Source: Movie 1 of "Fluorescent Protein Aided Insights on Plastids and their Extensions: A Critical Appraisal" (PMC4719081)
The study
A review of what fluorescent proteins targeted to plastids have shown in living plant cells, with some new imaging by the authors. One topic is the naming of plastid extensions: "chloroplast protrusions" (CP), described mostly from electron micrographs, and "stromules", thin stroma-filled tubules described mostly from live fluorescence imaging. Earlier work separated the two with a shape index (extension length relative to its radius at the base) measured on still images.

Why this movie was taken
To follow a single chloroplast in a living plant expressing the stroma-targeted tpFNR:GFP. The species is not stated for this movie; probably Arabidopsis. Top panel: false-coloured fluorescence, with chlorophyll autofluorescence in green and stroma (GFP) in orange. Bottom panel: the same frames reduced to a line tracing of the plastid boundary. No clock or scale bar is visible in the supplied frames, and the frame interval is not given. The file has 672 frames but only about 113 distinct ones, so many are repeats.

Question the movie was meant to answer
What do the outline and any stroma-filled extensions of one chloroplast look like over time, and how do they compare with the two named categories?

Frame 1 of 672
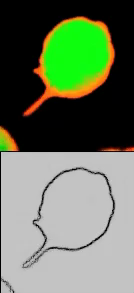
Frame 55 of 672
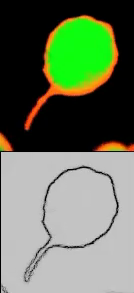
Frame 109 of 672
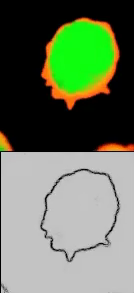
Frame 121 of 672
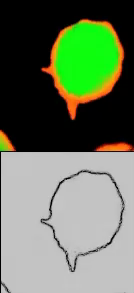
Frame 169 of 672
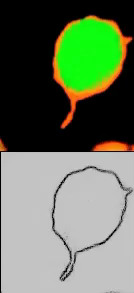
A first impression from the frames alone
Three separately grown stromules reach nearly the same cytoplasmic spot from different bases. Seen: the tip of the first stromule (1-39), the far end of the bent second stromule (about 229) and the tip of the third stromule (324) lie within roughly a tenth to a fifth of a body width of each other in the field. They start from different places on the envelope, and the second arrives only after turning sharply. The final tubule (667) also lies close to the line of the first and third, although the chloroplast has moved. Inference: the target or lane may belong to the cytoplasm (an ER junction, actin cable or microtubule) and not to the plastid. If so, different parts of the envelope are captured by one lasting structure, and direction is set from outside. Tips also pass through other positions, and distances were estimated from contact sheets, so chance overlap is possible.

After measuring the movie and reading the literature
Three chloroplast tubules' shared endpoint fits chance crossing
On one chloroplast, the tips of three successive thin tubules did come near the same place, but only briefly and no more closely than the same tubules turned in random directions often would, so this movie gives no good evidence of a fixed target in the cell.

A chloroplast that repeatedly sends stromules to one place would suggest a target in the cytoplasm. This movie is one chloroplast with three relevant stromules. It has no usable drift reference, no second marker and no companion movie, so the decisive tests cannot be run.

The coincidence is there. Tracking the distinct images (one per six file frames) puts the tips of all three stromules within 7.6 px in frames 3, 225 and 327, a tenth of the 78 px body. The second arrives by bending sharply.

It does not amount to a target. First, the bases span only about 30 degrees of envelope, so tubules 37-61 px long share much ground. Second, tips hardly stay: they are within 7 px of the mean spot in 1 of 17, 3 of 33 and 1 of 5 images. The first later points to (32,137), the second reaches (11,120), and the third is seen there in a single image. A fourth long stromule comes within 10 px in 0 of 7 images. Third, chance does this well: rotating each tip track about its base gives as tight a meeting in 13-28% of trials. A dwell score gives P of 0.19-0.44, while the same score detects a planted spot at P 0.008. Fourth, the first and third shafts run parallel about 7 px apart, with 8% shared ground.

Some measurements lean the other way. Rotating tracks widely about the plastid centre gives P 0.04, which reflects that all four long stromules point lower left, although short extensions arise on the right and top. Tips agree better in field than plastid coordinates (7.6 against 10.7 px), but surrogates do as well in 8-18% of trials. First and second tip tracks touch to 0.2 px, about P 0.03 after correction for three pairs, but 14.5 px from the proposed spot. The body moved about 13 px meanwhile, and uncorrected drift could make or spoil any such agreement.

So the approach is seen, a preferred spot is not supported, and the cause is untested. A weak preference could escape three events.

The source paper uses the movie to show that one extension spans the CP and stromule categories (Figure 2). External guidance is already known: extension along microtubules, kinks at junctions and retraction to actin anchors (PMC5815851), and ER contacts (PMC10726010). What would be new, repeated capture at one lasting place, is not demonstrated. Co-labelled movies with a fixed reference would be needed to revive it.

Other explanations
1. A lasting cytoplasmic junction, cable or microtubule captures successive stromules (about 10%). For: field frame tighter than plastid frame (not significant), S1-S2 touch at (36,112), S2 bends that way. Against: almost no dwell, tips pass beyond, S4 misses (0 of 7), S1 and S3 shafts lie about 7 px apart and parallel, the one unusual contact is 14.5 px away from the proposed spot. Mechanism untested: no ER, actin or microtubule marker.
2. Flank bias from available cytoplasm or plastid polarity (about 12%; compatible with chance at the spot). For: 4 of 4 long stromules point lower left and the ±60 centre-rotation null gives P 0.04. Against: short extensions also arise on the right and top (frames 111, 165, 619-669). Cell outline is not visible.
3. Stage drift producing or shifting the coincidence (about 3%). Drift cannot be corrected; the body centre moved about 13 px over S1-S3, more than the 7.6 px coincidence, so field positions are themselves uncertain.

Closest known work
Nearest: PMC5815851 (opened; Kumar et al. 2018). In N. benthamiana, stromules extend along microtubules, kink at microtubule junctions and actin points, and pause at actin anchors on retraction. Same: guidance and anchoring from outside the plastid. Differs: passages read do not describe successive stromules from separate bases reaching one spot. PMC10726010 (opened; 2023): plastid-ER contacts linked to plastid shape and behaviour; cites Schattat 2011 for branching along ER tubules; no repeated-target result in passages read. PMC3091094 and PMC3172846 (Schattat 2011a,b): tried, not in the open collection, known only through citations. PMC11094753 and PMC5498514: search listings only, not opened. PMC4719081 is the source (opened). Left as new: only the repeated-target idea, which the data here do not support.

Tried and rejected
Drift correction from neighbours (clipped and deforming). Field versus plastid frame (field tighter by 3.1 px, P 0.08-0.18). Furthest-reach tips only: maximum spread 31.1 px, P 0.31 at ±30 and 0.12 at ±60. Lane overlap S3 on S1 (8%). Pinning of the stub left by S3, frames 333-543: tip x follows body x with slope 0.75, r 0.61, so no clear pin, although tip y varies less in the field (SD 1.1 px) than relative to the body (1.7 px). Frame 279 was dropped from S2 because the tracker chose the wrong end.

